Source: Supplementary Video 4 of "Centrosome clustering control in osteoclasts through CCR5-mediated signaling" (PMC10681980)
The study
The authors culture osteoclasts, the multinucleated cells that resorb bone, from bone marrow of wild-type and Ccr5-deficient mice, and compare their nuclei, centrosomes, microtubules and lysosomes. In some Ccr5-deficient cells they also express constitutively active Rho or Rac by adenovirus.

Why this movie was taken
It is one of a set following lysosomes around the nucleus in mature osteoclasts under four conditions: wild-type, Ccr5-deficient, and Ccr5-deficient with active Rho or active Rac. The frames carry no condition label; from file order this is probably the Ccr5-deficient cell without added Rho or Rac, but that is not certain. Single panel, unstained living cells, external phase contrast, 100x oil objective. Dark spots selected by size, contrast and intensity were defined as lysosome-like structures; red dots mark the tracked ones. The paper does not identify the large bright round objects. About 10 frames per second for 50 s; no clock printed. Scale bar 10 µm.

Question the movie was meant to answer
Do the tracked vesicles move, how far and how fast, and is there any preferred direction relative to the nuclei?

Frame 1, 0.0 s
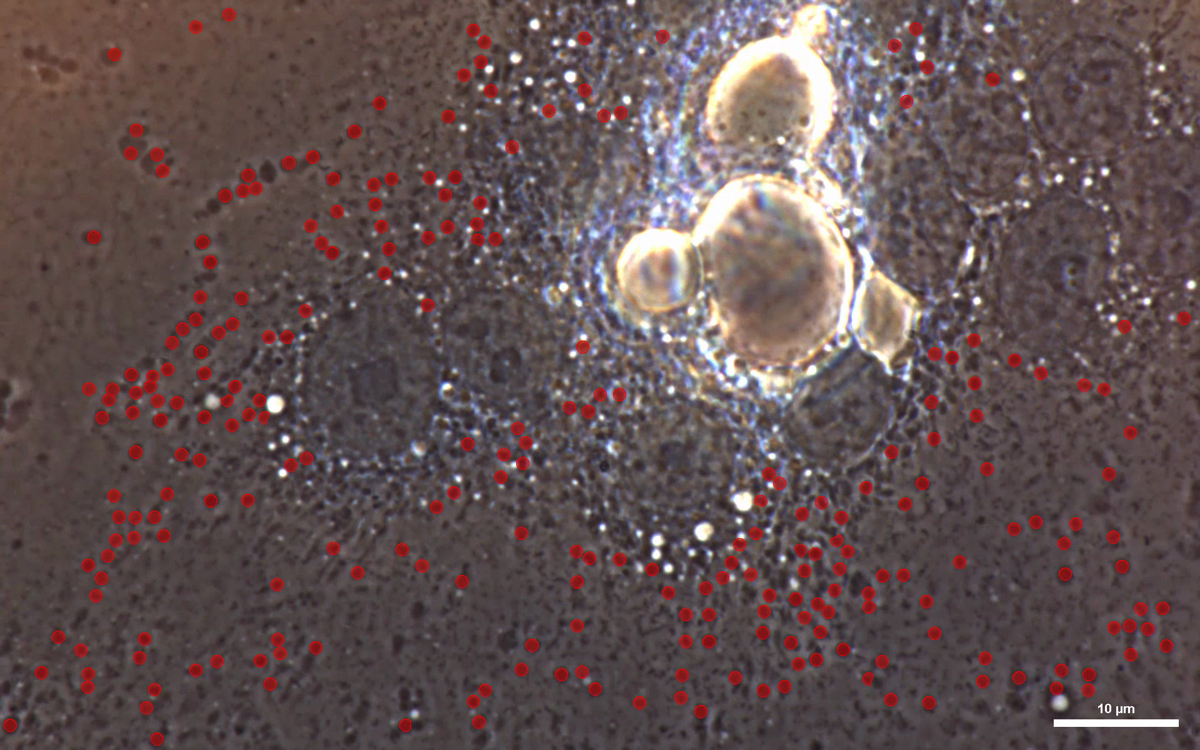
This is probably one mature osteoclast, a giant cell made by fusion of macrophage-lineage precursors, spread thinly on the dish. Several pale, rounded nuclei, roughly 10 µm across and some with dark nucleoli, appear to share granule-filled cytoplasm, although not every cell border can be traced. In osteoclasts generally, microtubules organised from centrosomes and nuclear surfaces carry lysosomes, with kinesins mostly driving them outward and dynein inward. During resorption, lysosomes fuse with the membrane facing bone, adding proton pumps and releasing cathepsin K. CCR5 signalling is thought to influence this traffic through Rho and Rac, so the tracks test whether vesicles travel along directed routes or merely jitter in place.

At the start, the cell holds a large, dispersed vesicle pool. Small organelles crowd the cytoplasm around and between nuclei, while tracked lysosome-like vesicles extend many micrometres into the thinner periphery, densest beside the left nucleus and below the central group. Bright granules, perhaps lipid droplets or other vesicles, cluster near nuclei but are largely untracked. The large refractile bodies could be rounded cells, or vacuoles; their halos hide nearby vesicles, so sparse tracking there need not mean few lysosomes. Position alone cannot yet reveal motion or direction.

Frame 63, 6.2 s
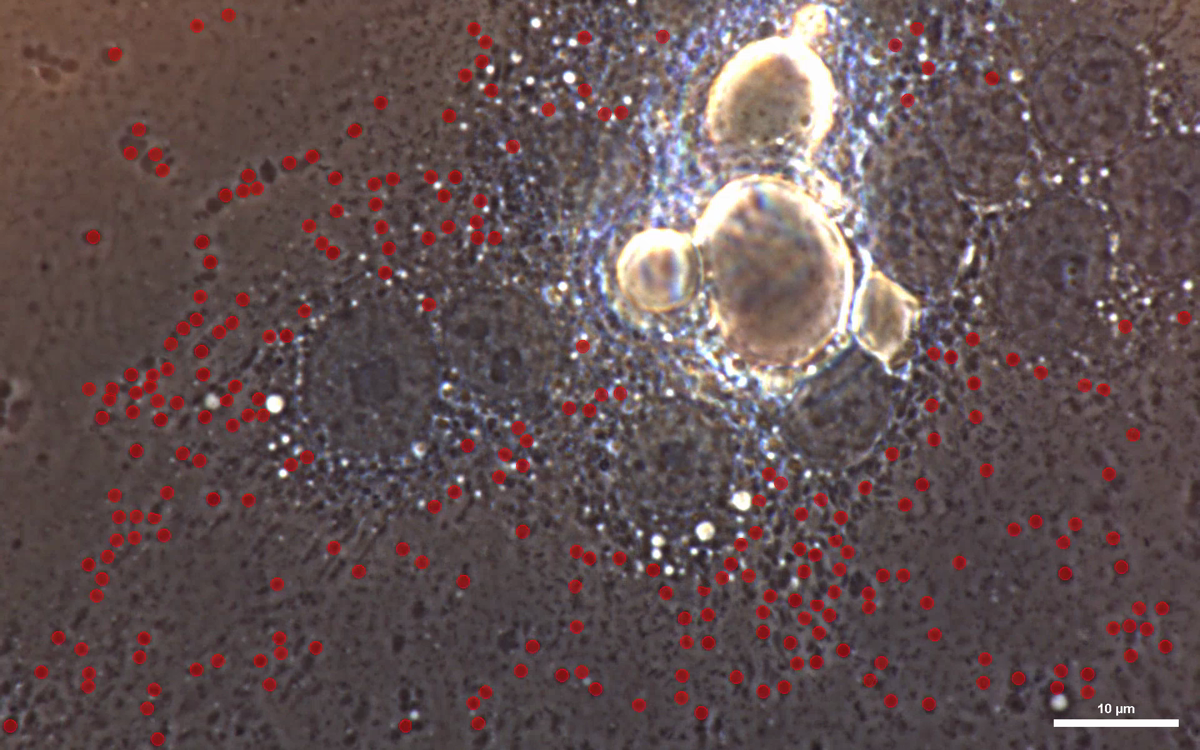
The tracked lysosome-like vesicles barely move: the typical one shifts only about 0.07 µm in six seconds, nearly all less than 0.2 µm, and the farthest about 0.4 µm. Nuclei and the large refractile bodies hold their positions, so these shifts are not whole-cell movement, although the smallest approach the precision of locating a spot. Lysosomes driven steadily by kinesin or dynein in other cells often travel several tenths of a micrometre to over a micrometre per second, which would carry them micrometres in this time. No tracked vesicle makes such a run.

The small shifts are not wholly independent, however. Neighbours within a few micrometres tend to shift the same way more often than chance allows: vesicles below the central nuclei edge away from them, while those below the left nucleus edge toward it, each group by less than about 0.1 µm on average. A slow creep of the surrounding cytoplasm could do this, on top of local restraint by actin, crowding, organelle contacts or opposing motors. In other cells, contacts with the endoplasmic reticulum do slow lysosomes (PMC8316374). Without the other conditions this slowness cannot be attributed to loss of CCR5.

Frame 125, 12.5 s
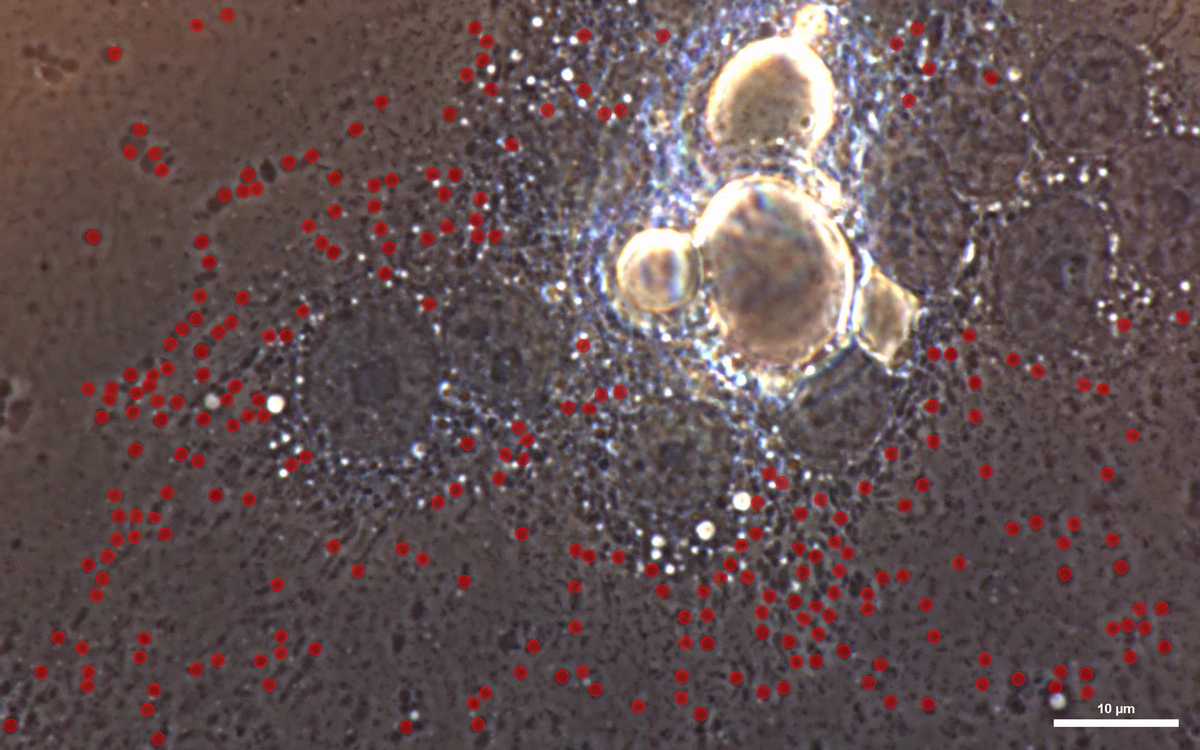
The tracked lysosome-like pool stays nearly stationary for a second interval: the typical vesicle ends about 0.07 µm from where it was, and only a few move 0.4 to 0.5 µm. These include two in the cytoplasm below the left pair of nuclei, one between that pair and the lower central nucleus, and one beside the right-hand side of the refractile group. Even these average under 0.1 µm/s, well below typical sustained motor-driven runs. Neighbours still tend to shift in the same direction, and the three near the left pair all move toward or alongside those nuclei, so part of the movement is shared locally, although the pool as a whole goes neither inward nor outward.

Transport has not stopped everywhere. From about 8 to 12 s an unmarked bright granule at the lower margin of the right-hand central nucleus appears to travel about 1 µm inward across that margin, reaching roughly 0.3 µm/s. This pace fits a brief microtubule-motor run, probably by dynein if the microtubule minus ends lie near the nucleus, but the granule's identity is unknown. The marked pool therefore describes the slow vesicles, not every organelle in the cell. The nuclei and refractile bodies hold still.

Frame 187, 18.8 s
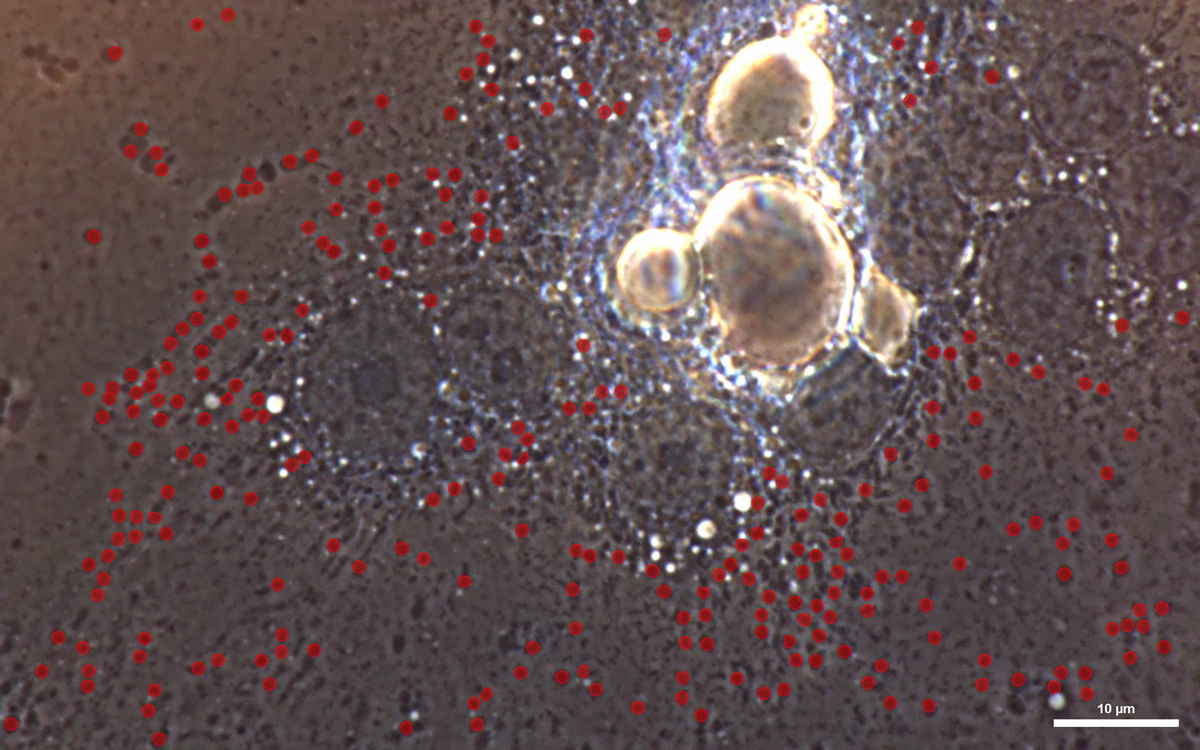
The tracked lysosome-like vesicles make no fast run in a third interval; the typical one again moves only about 0.07 µm. The largest clear shift, nearly 0.5 µm, belongs to a vesicle in the cytoplasm below the left pair of nuclei, while a neighbour about 2 µm away moves about 0.15 µm. That difference points to an extra local cause for the larger shift, perhaps a brief motor tug or a looser tether. It does not rule out slow cytoplasmic flow, because vesicles across the region below the left nucleus share a mean shift of almost 0.1 µm toward it.

If the typical six-second shift were pure diffusion, it would imply a coefficient of only about 0.0003 to 0.0005 µm²/s, so these vesicles would explore very little cytoplasm on this timescale. Some unmarked organelles do better: from about 15 to 18 s a faint bright granule in the cytoplasm above the far-right nucleus slides about 1 µm past its stationary neighbours, at roughly 0.3 µm/s. Motors therefore probably have usable tracks in this cell, and the slowness of the marked pool looks selective. Whether actin, organelle contacts or opposing motors hold it back cannot be seen in unstained cells.

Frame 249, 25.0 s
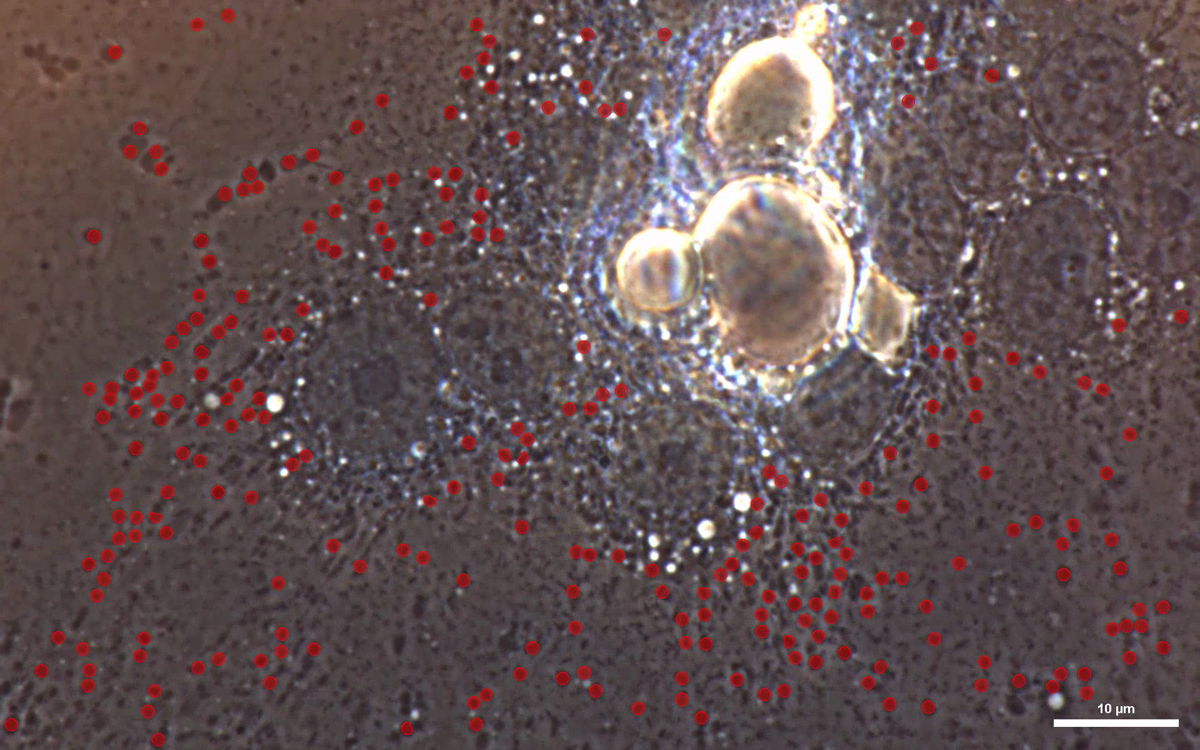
The tracked lysosome-like vesicles continue to creep through a fourth interval, with no fast run among them; the typical shift is still under 0.1 µm. The largest, about 0.4 µm, belongs to a vesicle in the cytoplasm between the left pair of nuclei and the refractile bodies, above those nuclei, and it moves away from the pair. Several neighbours there edge the same way by about 0.1 µm on average, so it is probably adding its own step to a shared regional creep. One vesicle below the left pair shifts about 0.3 µm sideways and slightly away from them, and one beside the far-right nucleus shifts about 0.2 µm toward it. Direction thus differs between regions, and the pool has no overall inward or outward bias.

The vesicle below the left pair is the one that stood out in the previous interval, and its neighbour about 2 µm away again moves only about 0.15 µm. Repeated mobility in one vesicle suggests a looser tether or intermittent motor engagement rather than a chance jolt. Most nuclei and the refractile bodies remain fixed, but the far-right nucleus has itself crept about 0.2 µm since the start, so that side of the cell is not a perfectly still reference.

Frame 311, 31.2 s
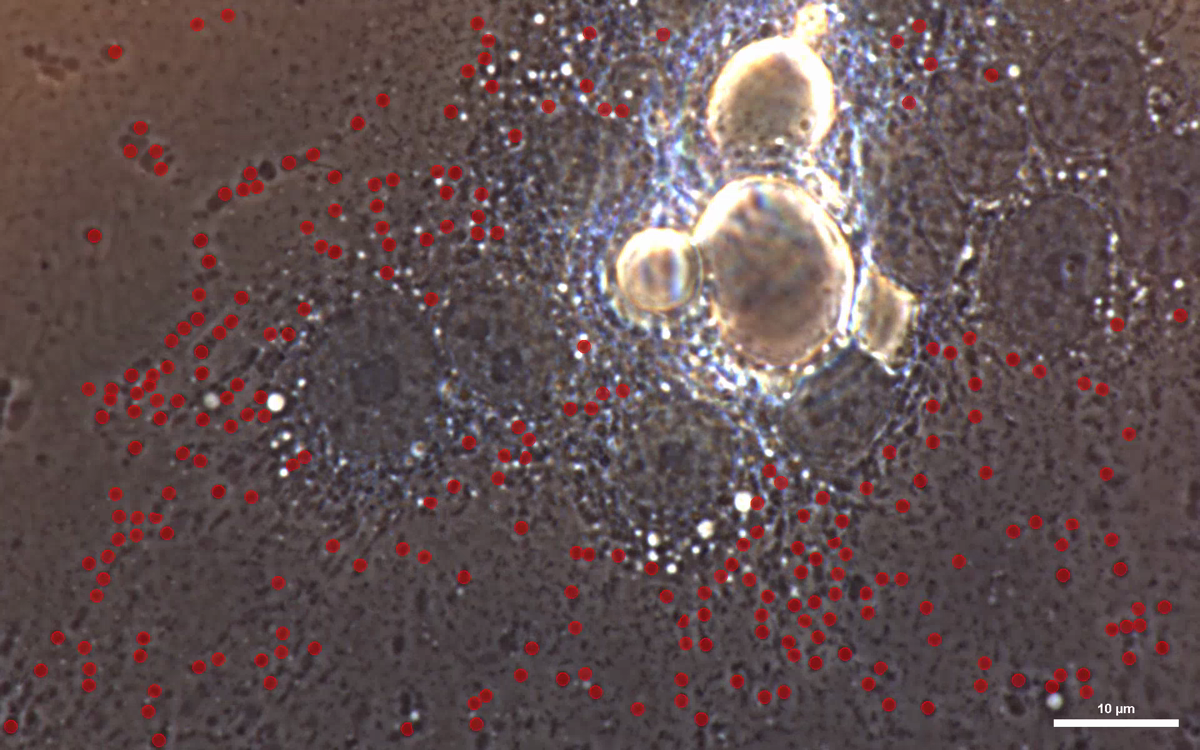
The cell now shows a clear directed run, but by an unmarked organelle. A small bright granule in the open cytoplasm below the left pair and the lower central nucleus, almost still until now, sets off at about 25 s and travels about 2.4 µm inward, toward the gap between those nuclei. It averages about 0.4 µm/s and briefly reaches about 0.7 µm/s, then slows. That distance, speed and directness fit transport along a microtubule, probably by dynein if minus ends lie near the nuclear surfaces, as microtubule organisation at osteoclast nuclei would allow (PMC12863296). What the granule is remains unknown.

The marked lysosome-like vesicles, by contrast, typically shift less than 0.1 µm, and the largest real shifts are about 0.3 µm. An apparent half-micrometre outward step below the lower central nucleus is not transport: two dark vesicles lie side by side there, and the tracking mark hops between them while both stay put. Nearer that nucleus, another vesicle edges inward by about 0.15 µm. The vesicles below the left pair, one of which had seemed repeatedly mobile, now all stay within about 0.2 µm, which favours sporadic mobility in a slow pool. The contrast with the running granule shows that tracks and motors work here, so the marked vesicles are probably held or disengaged.

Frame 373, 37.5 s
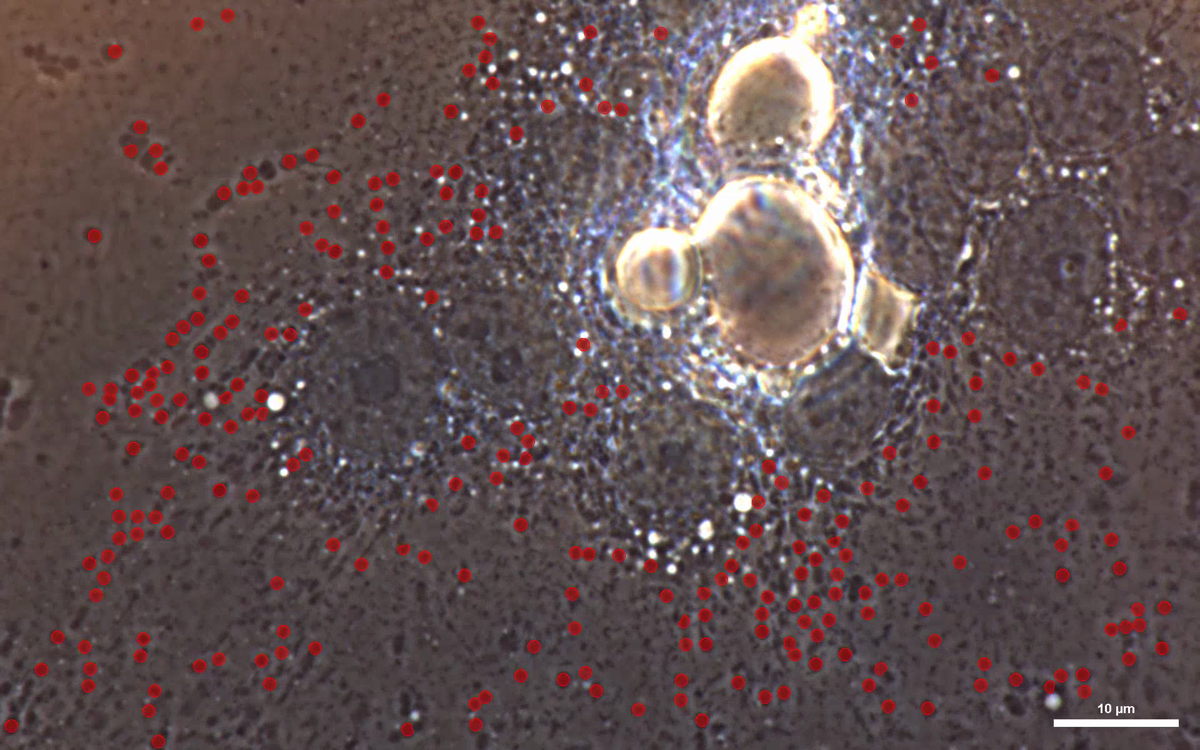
The tracked lysosome-like vesicles stay slow through a sixth interval, typically shifting less than 0.1 µm. The largest shifts are about 0.3 to 0.4 µm and differ in direction: a vesicle between the two lower central nuclei moves along the gap toward the refractile bodies, one in the cluster beside the left nucleus moves away from that nucleus, and one beside the far-right nucleus also moves away. There is still no fast run among them and no bias of the whole pool relative to the nuclei.

One vesicle just below the lower central nucleus, which had begun to edge inward, continues by about 0.2 µm. Repeated small movements in one direction are harder to explain by jostling around a fixed point and suggest slow pulling or a yielding tether. Outward transport is also possible here: between about 31 and 33 s an unmarked bright granule to the lower right of the same nucleus moves about 0.6 µm away from it, at up to 0.4 µm/s, opposite in sense to the inward granule run of the last interval. Both transport directions therefore appear to operate, consistent with kinesin and dynein sharing the traffic, though neither motor is visible. Most nuclei stay fixed, while the far-right one has now crept about 0.4 µm.

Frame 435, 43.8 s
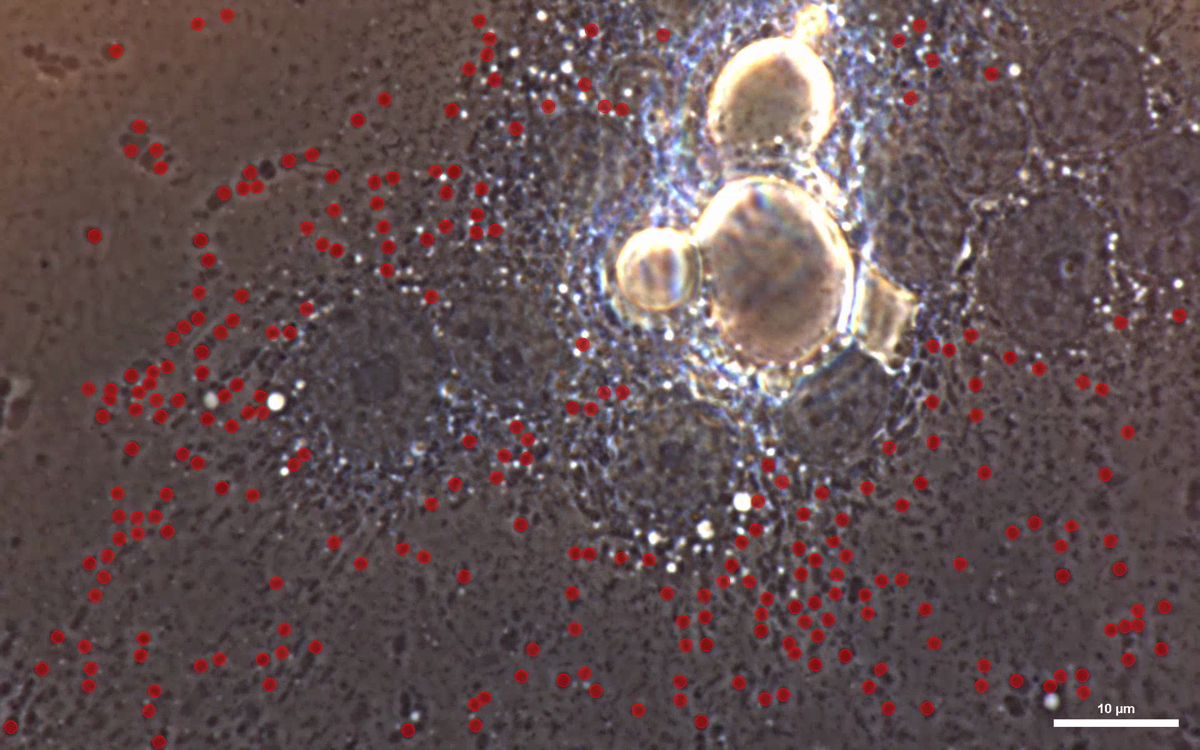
Most tracked lysosome-like vesicles stay slow through a seventh interval, typically shifting less than 0.1 µm, but one is now clearly being carried inward. The vesicle just below the lower central nucleus moves about 0.5 µm toward that nucleus, progressing through the whole interval at about 0.08 µm/s, while nearby vesicles barely move. Since about 25 s it has gained about 0.9 µm in nearly the same direction. Persistence like this fits slow, loaded dynein pulling or a dragged attachment better than elastic recoil or random jostling, although the tracks cannot name the force.

Two other shifts of about 0.4 µm stand out. A vesicle at the right-hand side of the right-hand central nucleus moves along the nuclear margin, and one in the cytoplasm to the upper left of the refractile bodies moves farther from the left pair of nuclei, in the same direction as earlier and as its neighbours, which share a mean shift of about 0.1 µm. That second movement therefore combines individual transport with a regional creep of the cytoplasm. The pool as a whole still has no common direction, because other regions creep other ways. The left and central nuclei hold nearly still.

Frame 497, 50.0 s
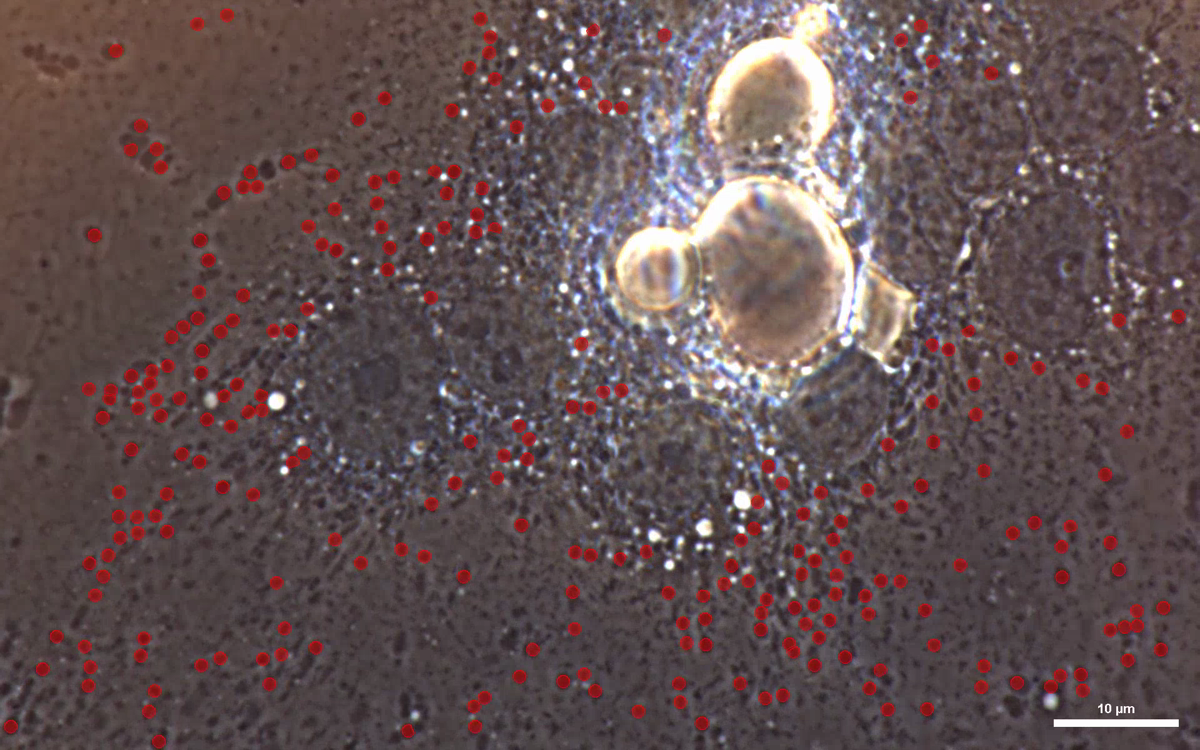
The lysosome-like vesicles end the movie still slow, typically shifting less than 0.1 µm in this last interval. The clear exception is again the vesicle just below the lower central nucleus, which moves about 0.65 µm toward that nucleus at roughly 0.1 µm/s while nearby vesicles barely shift. Since about 25 s it has travelled about 1.6 µm inward, gaining speed, so it is making a slow directed run. Dynein working against a load is a plausible cause, but one vesicle cannot prove it.

Over 50 s the small shifts add up in a patterned way. The typical vesicle ends about 0.4 µm from its start and about one in twenty-five exceeds 1 µm, and neighbours have moved together. Vesicles below the two lower central nuclei have mostly drifted away from them by about 0.3 µm, those below the left nucleus toward it by about 0.6 µm, and those above the left pair away by about 0.7 µm. The unmarked cytoplasmic texture follows much the same pattern, so slow cytoplasmic flow or deformation probably carries much of the pool. Because displacement keeps growing faster than diffusion predicts, strict confinement is unlikely. The far-right nucleus has crept about 0.5 µm, while the left and lower central nuclei moved 0.2 µm or less. Whether any of this reflects CCR5 loss requires the wild-type, active-Rho and active-Rac cells.

